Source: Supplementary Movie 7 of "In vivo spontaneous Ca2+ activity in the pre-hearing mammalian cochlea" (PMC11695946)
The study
The authors surgically open a small window in the bone over the apical coil of the cochlea in living, isoflurane-anaesthetised mouse pups, leaving the membranes beneath sealed, and use two-photon microscopy to record calcium signals in inner hair cells (IHCs), supporting cells and nerve terminals before hearing begins.

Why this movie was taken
It is part of the description of the afferent terminals of spiral ganglion neurons, which contact the IHCs on the modiolar side (towards the cochlear nerve) and the pillar side (towards the outer hair cells). The mouse is a postnatal day 4 GCaMP6f fl/fl NeuroD1-Cre pup, with no stimulus; NeuroD1-Cre drives the calcium sensor GCaMP6f (grey, brighter when calcium rises) in afferent fibres and terminals. A title card precedes a single panel; the two sides are not labelled in the frames seen. Playback is 3x; the clock reads 354 s at the end. Apparent freezes are still images replacing motion artefacts. Scale bar 10 µm.

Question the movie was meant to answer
Does calcium in the terminals change over time, and if so, where, when, and how do changes in different terminals relate to one another?

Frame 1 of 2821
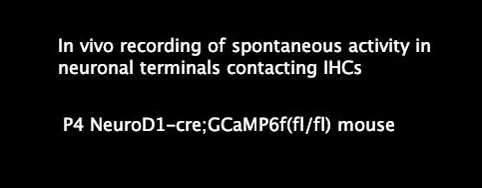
The system is the first synapse of the auditory pathway about a week before hearing begins. In the mouse cochlea, each inner hair cell is contacted at its base by the peripheral endings of spiral ganglion neurons, some on the modiolar side and some on the pillar side. Work in other preparations shows that, before sound can drive them, immature hair cells fire calcium action potentials and release glutamate. This opens AMPA receptors on the terminals, and the depolarised fibres carry bursts to the brainstem, where they help refine auditory circuits. Supporting cells of the greater epithelial ridge can release ATP, which recruits neighbouring hair cells and so synchronises groups of fibres.

Here NeuroD1-Cre places GCaMP6f in the afferents, so a brightening will report calcium entering the fibre or terminal, probably through receptors and voltage-gated channels, and not hair cell calcium directly. With no stimulus given, any rise must be spontaneous. Terminals sharing a hair cell or a supporting-cell signal should rise together, whereas independent release sites could let them rise separately.

The state of these terminals is still unknown: only the card naming the P4 mouse is shown, so neither resting calcium nor activity can be judged yet.

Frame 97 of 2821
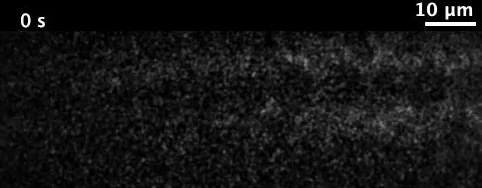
The afferent terminals start the recording close to rest: GCaMP6f is faint throughout, and no single ending stands out clearly from the noise, as expected if cytosolic calcium is low between bouts of activity. GCaMP6f is dim at resting calcium, so this weak glow gives a baseline but cannot separate silent terminals from ones that express little sensor.

The endings already show their arrangement. They form two faint, patchy bands about 10 µm apart with a darker strip between them, which is probably the row of inner hair cells, unlabelled because they do not express the sensor. One band would then hold the modiolar contacts and the other the pillar contacts, though nothing here shows which is which. Both bands fade toward one end of the row, perhaps because the curving coil leaves the focal plane there, so dimness at that end need not mean less calcium. With only this first moment at 0 s, no spontaneous rise can be claimed yet.

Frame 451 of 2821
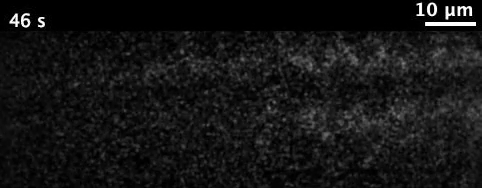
The afferent terminals stay near rest through most of the first 46 s: both bands keep the same weak GCaMP6f glow, and no group of endings brightens together. The one probable exception comes at 33 s, when a spot only a few micrometres wide in the longer-running band rises by roughly half over its resting glow in a single image and is gone by 34 s, with no clear partner across the hair cell row. It could be one terminal receiving a little glutamate, but a single small spot stays only a candidate.

The quiet fits activity arriving in brief bouts, with the hair cells probably releasing too little glutamate between them to load the terminals with calcium. Images come about 0.75 s apart, so a transient can occupy just one of them, and the briefest GCaMP6f responses could be blunted or missed.

The persistence of the two bands supports their being real rows of fibres and endings rather than noise. One of them can be followed much farther along the hair cell row than the other, so the fading is unequal, perhaps because the tissue tilts through the focal plane or because sensor expression differs.

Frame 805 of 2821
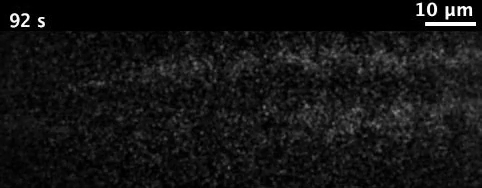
The afferent terminals now show their first clear spontaneous calcium rises, each confined to about one hair cell width. At 69–70 s, endings on both sides of the row brighten together over about 8 µm, near the end opposite to where the shorter band fades, and are back near rest by 71 s. At 86 s, an arc of endings in the longer-running band lights up for one image, with weaker spots directly across from it. Pairing across the dark strip suggests that one inner hair cell fired and released glutamate onto both sets of terminals.

Two smaller rises, at 60 and 75 s, recur at one site in the longer-running band, where a thin fibre running away from the hair cells brightens together with its endings. Only a faint glow appears opposite, where the shorter band is dim, so these could be single fibres responding or a hair cell whose other contacts lie out of focus.

Nothing spreads along the row, so these events argue against a strong supporting-cell signal depolarising many hair cells at once. In neonatal explants, isolated hair cell calcium transients arise without supporting-cell waves (PMC6077211), and the same may apply here.

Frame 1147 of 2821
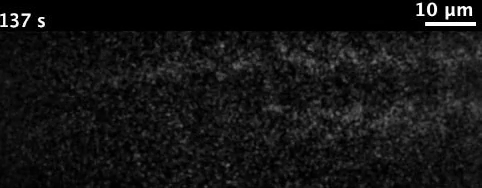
The afferent terminals become more active, still mostly one hair cell at a time. From 102 to 105 s, two clusters of endings directly across from each other rise to about twice their resting glow, fall back by 106 s, and rise again at 107–108 s, while the strip between them stays dark. Each cluster spans about 6–8 µm along the row, roughly one inner hair cell, so one cell probably fired twice in a few seconds and released glutamate onto both sides each time. This supports the unlabelled strip being hair cell bodies.

During the first of these rises, at 103–104 s, endings more than 50 µm away toward the fading end also brighten, in the longer-running band only, with resting endings between. Such a gap does not look like a wave passing along the row; two hair cells may have fired by coincidence.

At 125 s a strong paired rise appears at the very edge of the field for one image, and may extend beyond it. Weak rises confined to the longer-running band appear at 97 s and 127 s, the latter where a fibre and its endings brightened earlier. Terminals on one side may thus respond with little from the other, although focus could hide partners.

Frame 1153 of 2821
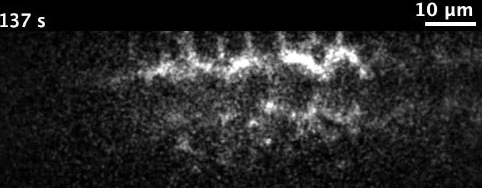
The afferents now fire together across several hair cells: calcium rises on both sides of the row over about 50 µm, roughly five or six hair cell widths, while endings farther along stay dim. The rise appears from one image to the next, within about 0.75 s, so its order along the row is hidden, but it is much broader than the single-cell events before it. Neighbouring hair cells probably released glutamate together, perhaps depolarised by a shared supporting-cell ATP or potassium signal, though neither is imaged here. In neonatal explants, synchronous bursts in neighbouring hair cells mostly follow supporting-cell calcium waves (PMC6077211).

The longer-running band responds more strongly, as nearly continuous arcs joined by thin fibres that run away from the hair cells at intervals; these may be radial fibres heading to the ganglion, which would make this the modiolar side. However, a few spots also lie outward of the other band, so the side stays uncertain. The opposite endings show weaker, separate spots; they may take up less calcium, or fewer may lie in focus. A tissue shift would not easily explain such a bounded, intense rise.

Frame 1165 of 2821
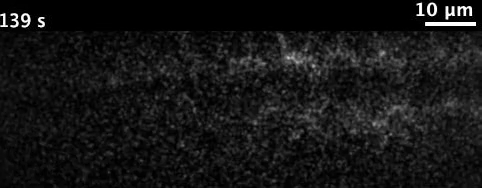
The afferents recruit a little further along the row and then clear their calcium almost together, making this a brief synchronous burst. At 138 s, the central arcs and the opposite spots remain raised, while endings about one to two hair cell widths beyond one edge become visible and those at the other edge strengthen, so activity now spans about 60 µm. The burst was still growing at its margins: neighbouring hair cells were probably recruited slightly later, as a spreading supporting-cell ATP or potassium signal could do, though weaker or later release at the edges would look similar.

By 139 s both sides are near baseline, with only a weak remnant in one of the strongest arcs and its fibre, and a fainter one at the late-recruited margin. So fast a fall, within one imaging interval of about 0.75 s, suggests that glutamate release stopped and calcium was pumped out or buffered, with the sensor's own decay setting a limit. The remnant lies where its arc was, which argues against a large tissue shift as the cause.

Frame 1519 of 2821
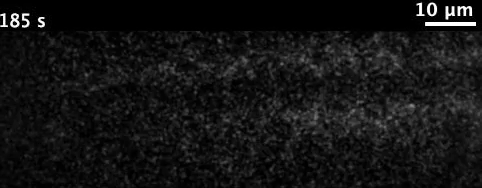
The afferents do not go straight back to rest after the synchronous burst: at 140–141 s, paired endings on both sides of one hair cell rise again to about twice their resting glow, while the rest of the burst region is already quiet. They lie at the margin recruited late in the burst, and had dipped at 139 s, so this is renewed calcium entry rather than slow clearance. The same endings fired at 102–105 and 107–108 s, which suggests one hair cell that fires readily by itself. It stays active for about 2 s and is near rest by 142 s.

A much weaker candidate appears at 154 s, over about 6 µm in the longer-running band where the 139 s remnant lay. It lasts one image with at most a faint rise opposite, so it is poor evidence for one-sided release.

From 155 to 185 s no further convincing group rise appears, and the endings in the burst region glow much as before it, so the burst left no lasting calcium load. Another multi-cell burst does not follow within about 45 s, consistent with large bursts being sparse while single-cell events are more common.

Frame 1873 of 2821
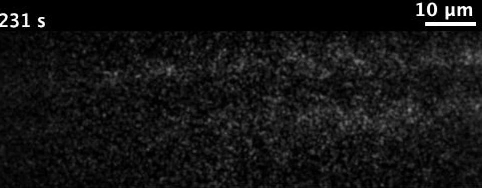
The afferent terminals fire several brief local bouts between 185 and 231 s, almost all in the longer-running band. At 203 s and 229 s endings at the edge of the field rise; at 213 s endings over about 12 µm brighten together with fibres leading away from the hair cells; at 221 s a small group rises toward the fading end. The strongest comes at 227 s, when endings over about 8–10 µm more than triple their glow for a single image, with only a weak rise across the row. Each is back to rest or fading within about a second.

Probably one or two hair cells fired each time. At the 227 s site the opposite endings share less of the rise than they did in the multi-cell burst, so weak or single-cell release may reach mainly one side, although blur from neighbours in a burst could exaggerate its two-sidedness.

No multi-cell burst has followed the first for about 90 s. The longer-running band's resting glow has meanwhile fallen by about a sixth toward the edge and risen slightly toward the fading end, which suggests a slow tilt of the tissue through focus rather than a change in resting calcium.

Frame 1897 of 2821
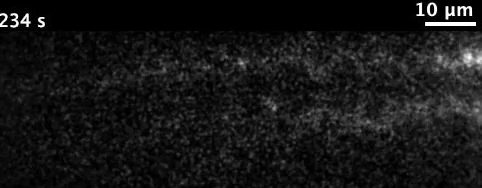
The afferents become active again at 234 s, with a spontaneous calcium rise at the end of the row opposite to where the shorter band fades. Endings in the longer-running band brighten strongly over roughly 10 µm, up to the edge of the field, and those directly across the hair cell row rise more weakly. Both sides were still near rest at 233 s, so calcium entered within about a second, and which side led cannot be told.

The pairing across the row again suggests shared glutamate release from one or two inner hair cells onto both sets of terminals. The unequal rise could reflect different release or calcium entry on the two sides, or how many endings lie in focus. Because the active cluster meets the edge, this could instead be the margin of a multi-cell burst centred outside the field.

Most endings farther along stay near rest; two small brighter patches among them are too close to the flicker to count as recruited.

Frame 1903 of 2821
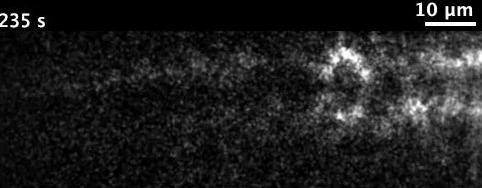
The afferents turn the event at the edge of the field into a multi-cell burst: by 235 s calcium has risen in endings along about 30 µm of the row, roughly three or four hair cell widths. This favours the earlier alternative that the edge cluster belonged to a larger burst.

The newly active endings in the longer-running band form an arc around a dark, rounded core about one hair cell wide, and spots rise across from it. This is probably one inner hair cell cupped by its terminals, strengthening the case that the dark strip is the hair cell row. Recruitment is patchy: endings in that band just beside the arc, toward the edge, rise much less, while the opposite band has a strong spot nearby.

The arc went from rest to bright between successive images about 0.75 s apart, some 15–20 µm from the first cluster. A shared ATP or potassium signal may have brought neighbouring hair cells to threshold at slightly different times, or moved along the row at 20 µm/s or more; a single step cannot tell these apart.

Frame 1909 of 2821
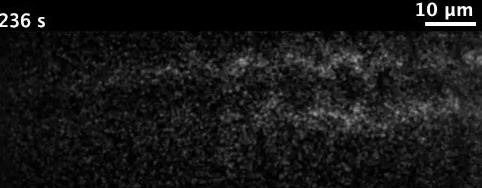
The burst moves along the hair cell row away from the edge of the field and then ends. While the terminals cupping the first hair cell are still at their peak, a new group beside them, about one hair cell width farther from the edge, gains calcium together with spots across the row. Meanwhile, the edge endings that rose first have already lost about half their rise. Neighbouring hair cells therefore probably fired in sequence, as expected if an ATP or potassium signal reached each in turn, though different thresholds under one shared signal could give the same order. Only three images capture the advance, and its steps are unequal, so they do not define a steady speed.

By 236 s both sides have dropped close to rest, leaving a weak glow along the same arcs and spots. Their staying in place argues against tissue shift, so glutamate release probably stopped and the terminals cleared their calcium.

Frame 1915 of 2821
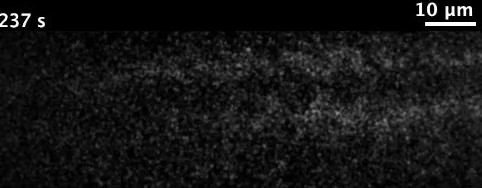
The afferents finish clearing calcium: between 236 and 237 s, the weak glow left in the arcs and in the spots across the hair cell row sinks to the patchy resting level on both sides. The burst therefore lasted between 2 and 3 s from its first rise at the edge of the field to baseline. This last, dim phase probably reflects calcium extrusion and buffering, together with the slow tail of GCaMP6f itself, rather than continuing strong glutamate release.

Beyond the last recruited group, endings about one hair cell width farther from the edge show only a faint rise at 236 s, roughly half above rest, which is gone at 237 s. The sequence of recruitment thus faded out within the field instead of running on along the row. If an ATP or potassium signal was driving the hair cells, it probably became too weak to bring the next ones to threshold. Those hair cells could also have released too little glutamate to detect, especially where the shorter band is already dim.

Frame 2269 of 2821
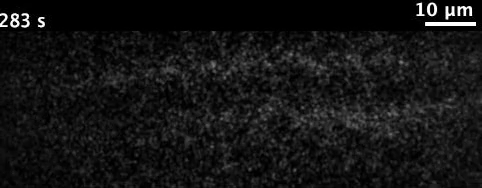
The afferent terminals return to local activity after the second burst. From 237 to about 269 s both bands stay quiet, but between 270 and 274 s one group of endings in the longer-running band, about 6–8 µm wide and toward the fading end, rises repeatedly, reaching nearly twice its resting glow at 273 s. It rises again more weakly at 278 s. These are the endings that fired strongly at 227 s, and they lay outside the second burst, so one hair cell there is probably firing on its own in short runs rather than as an after-effect.

Across the row only a faint rise accompanies it. The shorter band is dim at that place, so the opposite contacts may be out of focus, or this hair cell may drive mainly one side.

The terminals that took part in the second burst show no lasting extra glow, so they probably cleared their calcium. No multi-cell burst appears in these 46 s, so whatever coordinates neighbouring hair cells is probably between bouts even while a single cell remains active.

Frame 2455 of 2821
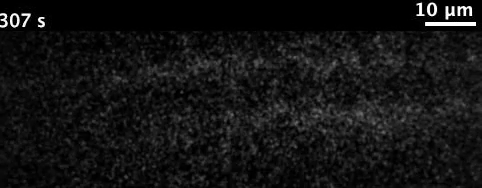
One small group of afferent endings stays active while the rest are quiet. At 285 s the endings toward the fading end that fired at 227 and 273 s rise again, to about twice their resting glow, with weaker signal in neighbouring endings and across the row, and sink back by 287 s. The repeated site and its width of about one hair cell suggest that the same inner hair cell keeps releasing glutamate by itself. From 287 to 307 s no other convincing rise appears on either side.

About 70 s have now passed since the second burst. The first two bursts were roughly 95 s apart, so this silence of the multi-cell kind still fits sparse bouts and does not show that activity is running down. The longer-running band now rests dimmer toward the edge of the field than at the start, while its other end does not. Such an uneven loss points to a slow change of focus more than to bleaching or to lower calcium in the terminals.

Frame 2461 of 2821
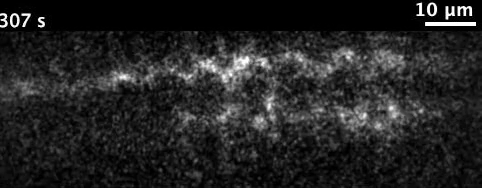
The afferents fire their most widespread burst so far at 307 s, about 70 s after the last. From one image to the next, about 0.75 s, calcium rises along about 80 µm of the longer-running band, eight to ten hair cell widths, and along about 50 µm of the opposite band. Probably a larger run of neighbouring hair cells released glutamate nearly together, as a stronger shared ATP or potassium signal could cause. The rise is already large at the fading end and weakest toward the opposite edge, which hints that it began on the fading side, but one image cannot show the order.

The longer band again forms scalloped arcs, consistent with endings cupping successive hair cells. Opposite it, a thin bright strand reaches into the dark strip, perhaps a fibre passing between hair cells. Endings at the fading end now respond in the longer band without clear partners across the row, so hair cells there probably do release; the opposite endings may be out of focus or weakly labelled. Endings at the other edge, which started the second burst, stay near rest, so bursts can begin from different places.

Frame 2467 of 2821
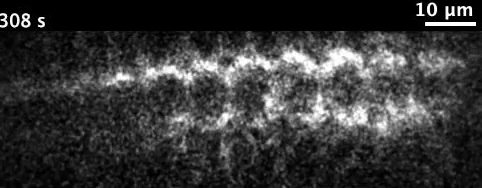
The afferents are still building the burst at 308 s. In the next image, about 0.75 s later, calcium in the longer-running band climbs from a patchy glow to strong, continuous arcs, and endings across the row strengthen with it. Successive arcs enclose dark cores roughly 9–10 µm apart, strong support for terminals cupping neighbouring inner hair cells. The shared timing suggests that these cells kept releasing glutamate together.

The active region also shifts. The farthest endings at the fading end are already dimmer, whereas endings near the opposite edge, close to rest at 307 s, now rise. An ATP or potassium signal could have moved along the row, though different hair cell thresholds would look similar.

Thin strands now cross the dark strip between cores, probably fibres passing between hair cells, and others run outward from the shorter band. If those are radial fibres, the shorter band could equally be modiolar, so fibre direction does not decide which side is which.

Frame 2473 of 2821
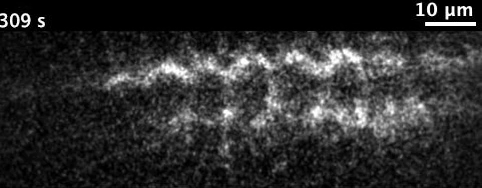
The afferents hold the widespread burst at 309 s while its activity keeps moving along the row. Calcium in the central arcs falls only modestly over most of a second, and endings across the hair cell row stay raised. The first burst had nearly cleared over a similar interval, and GCaMP6f usually decays in less than a second, so hair cells are probably still releasing glutamate, though a larger calcium load that clears more slowly would look similar.

The two ends change in opposite directions. The farthest endings at the fading end have lost most of their rise, whereas endings at the very edge on the other side, near rest at 307 s and only slightly raised at 308 s, reach their highest level now. Activity has therefore swept from the fading end to the opposite edge, some 90 µm, in about 1.5 s, while the centre stayed active throughout. A moving ATP or potassium signal could produce this, although a gradient of hair cell thresholds under one shared signal would also fit.

One strand crossing between hair cells and an outward fibre remain visible, so calcium is probably raised in fibres as well as terminals.

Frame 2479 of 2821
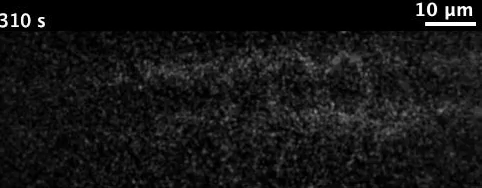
The afferents end the widespread burst abruptly: in under a second, calcium falls from a strong plateau to near rest on both sides of the hair cell row and along its whole active length. A weak glow still outlines the same arcs, including one around a dark hair cell core, and a dim patchy band remains across from it. Because these outlines stay in place, a tissue shift is unlikely to explain the loss.

This fall helps interpret the plateau at 309 s. If the terminals can clear most of their calcium this quickly, slow removal of a large load explains the plateau poorly, so hair cells were probably still releasing glutamate then and stopped soon after. The near-simultaneous ending suggests that neighbouring hair cells lost their shared drive together, perhaps as ATP or potassium was removed or as the cells repolarised.

The burst lasted about 3 s, like the second one, so it was larger mainly because it recruited more hair cells.

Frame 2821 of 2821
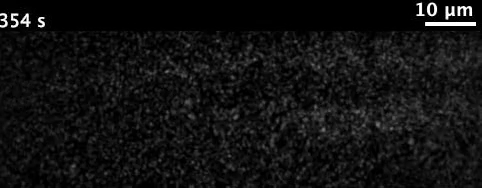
The afferents settle after the widespread burst, apart from a few brief local rises. At 311 s, endings at the edge of the longer-running band, the last to join the burst, brighten once more, and by 312 s the arcs have sunk into the patchy baseline. Around 319–321 s a weak glow appears at the fading end, too close to a change of focus to be sure. At 351–352 s, paired endings on both sides of one hair cell near the edge rise by about three quarters and then clear, so the synapses remain active to the end even though no further multi-cell burst occurs before 354 s.

Across the recording, calcium in these terminals changes on two scales. Local rises of about one hair cell width recur every few seconds to tens of seconds, often at the same endings, some clearly paired across the row and others mainly in the longer-running band. Multi-cell bursts near 137, 234 and 307 s are rarer and recruit both sides, partly in sequence. This fits hair cells that release glutamate on their own, with neighbours only occasionally coordinated, probably by ATP or potassium.

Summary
Before hearing begins, inner hair cells drive spiral ganglion afferents without sound. In explants, ATP released by supporting cells acts on their own P2RY1 receptors and makes them release potassium, which depolarises neighbouring hair cells (PMC7015667); hair cells also fire isolated transients without such waves (PMC6077211). Here GCaMP6f reports only the resulting afferent calcium.

The terminals flank a dark strip, probably the unlabelled hair cell row. Against a dim resting glow they show two kinds of activity over 354 s. Local rises, about one hair cell wide, last one to a few images (about 0.75 s each). Clear two-sided ones occur at 69–70, 102–105, 107–108, 125, 140–141 and 351 s, and others, mainly in the longer-running band, at 60, 75, 203, 213, 221, 227, 229, 270–274 and 285 s. Three multi-cell bursts are larger: at 137–139 s over 50–60 µm; at 234–236 s, starting at the edge of the field and recruiting endings stepwise over at least 30 µm; and at 307–310 s over more than 80 µm, with arcs around successive hair cell cores. The terminals clear most of their calcium within about a second of each event.

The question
The movie answers it largely. Calcium clearly changes over time, in frequent local rises and rare bursts (frames 1151–1161, 1896–1906, 2461–2476). In bursts and many local events, endings facing each other across the row rise together, which supports release from a shared hair cell. Some sites fire repeatedly: one pair at 102–105, 107–108 and 140–141 s, and one group toward the fading end at 227, 270–274, 278 and 285 s. In two bursts activity also shifts along the row from image to image.

It does not settle which side is modiolar or pillar, whether one side leads, or whether single terminals act independently: rises mainly in one band could reflect focus. Hair cells and supporting cells are not imaged, so the drive is inferred. The longer band's resting glow falls toward the edge, probably because focus drifts.

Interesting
First, the balance between sides differs between events. At the site active at 227, 273 and 285 s, the opposite endings gain about a fifth to a quarter as much signal as the longer band, but about 0.4–0.5 in the multi-cell bursts; the pair active at 102–108 s shows no such difference. Weak firing may reach mainly one side's synapses at some hair cells, though blur from neighbours and focus could contribute. I have low to moderate confidence. Dual-plane imaging with a structural label, or glutamate-sensor imaging, would test it.

Second, the largest burst sweeps from the fading end to the opposite edge in about 1.5 s (frames 2461–2476), then collapses within one image interval along most of its length (frame 2481). Starting may depend on a spreading signal and stopping on a shared one. In explants, supporting-cell shrinkage enlarges the extracellular space and speeds potassium dispersal (PMC7015667), which could help end bursts. I am fairly sure of the timing and unsure of the cause. Imaging supporting cells and terminals together, with purinergic blockers, would test it.

Third, the bursts last only about 1.5–3 s, whereas large supporting-cell waves in explants last about 12 s (PMC6077211). If such waves drive these bursts, terminals may follow only their onset or peak, or the in vivo signal may be briefer. Three bursts make this tentative; longer simultaneous recordings would show how the durations relate.

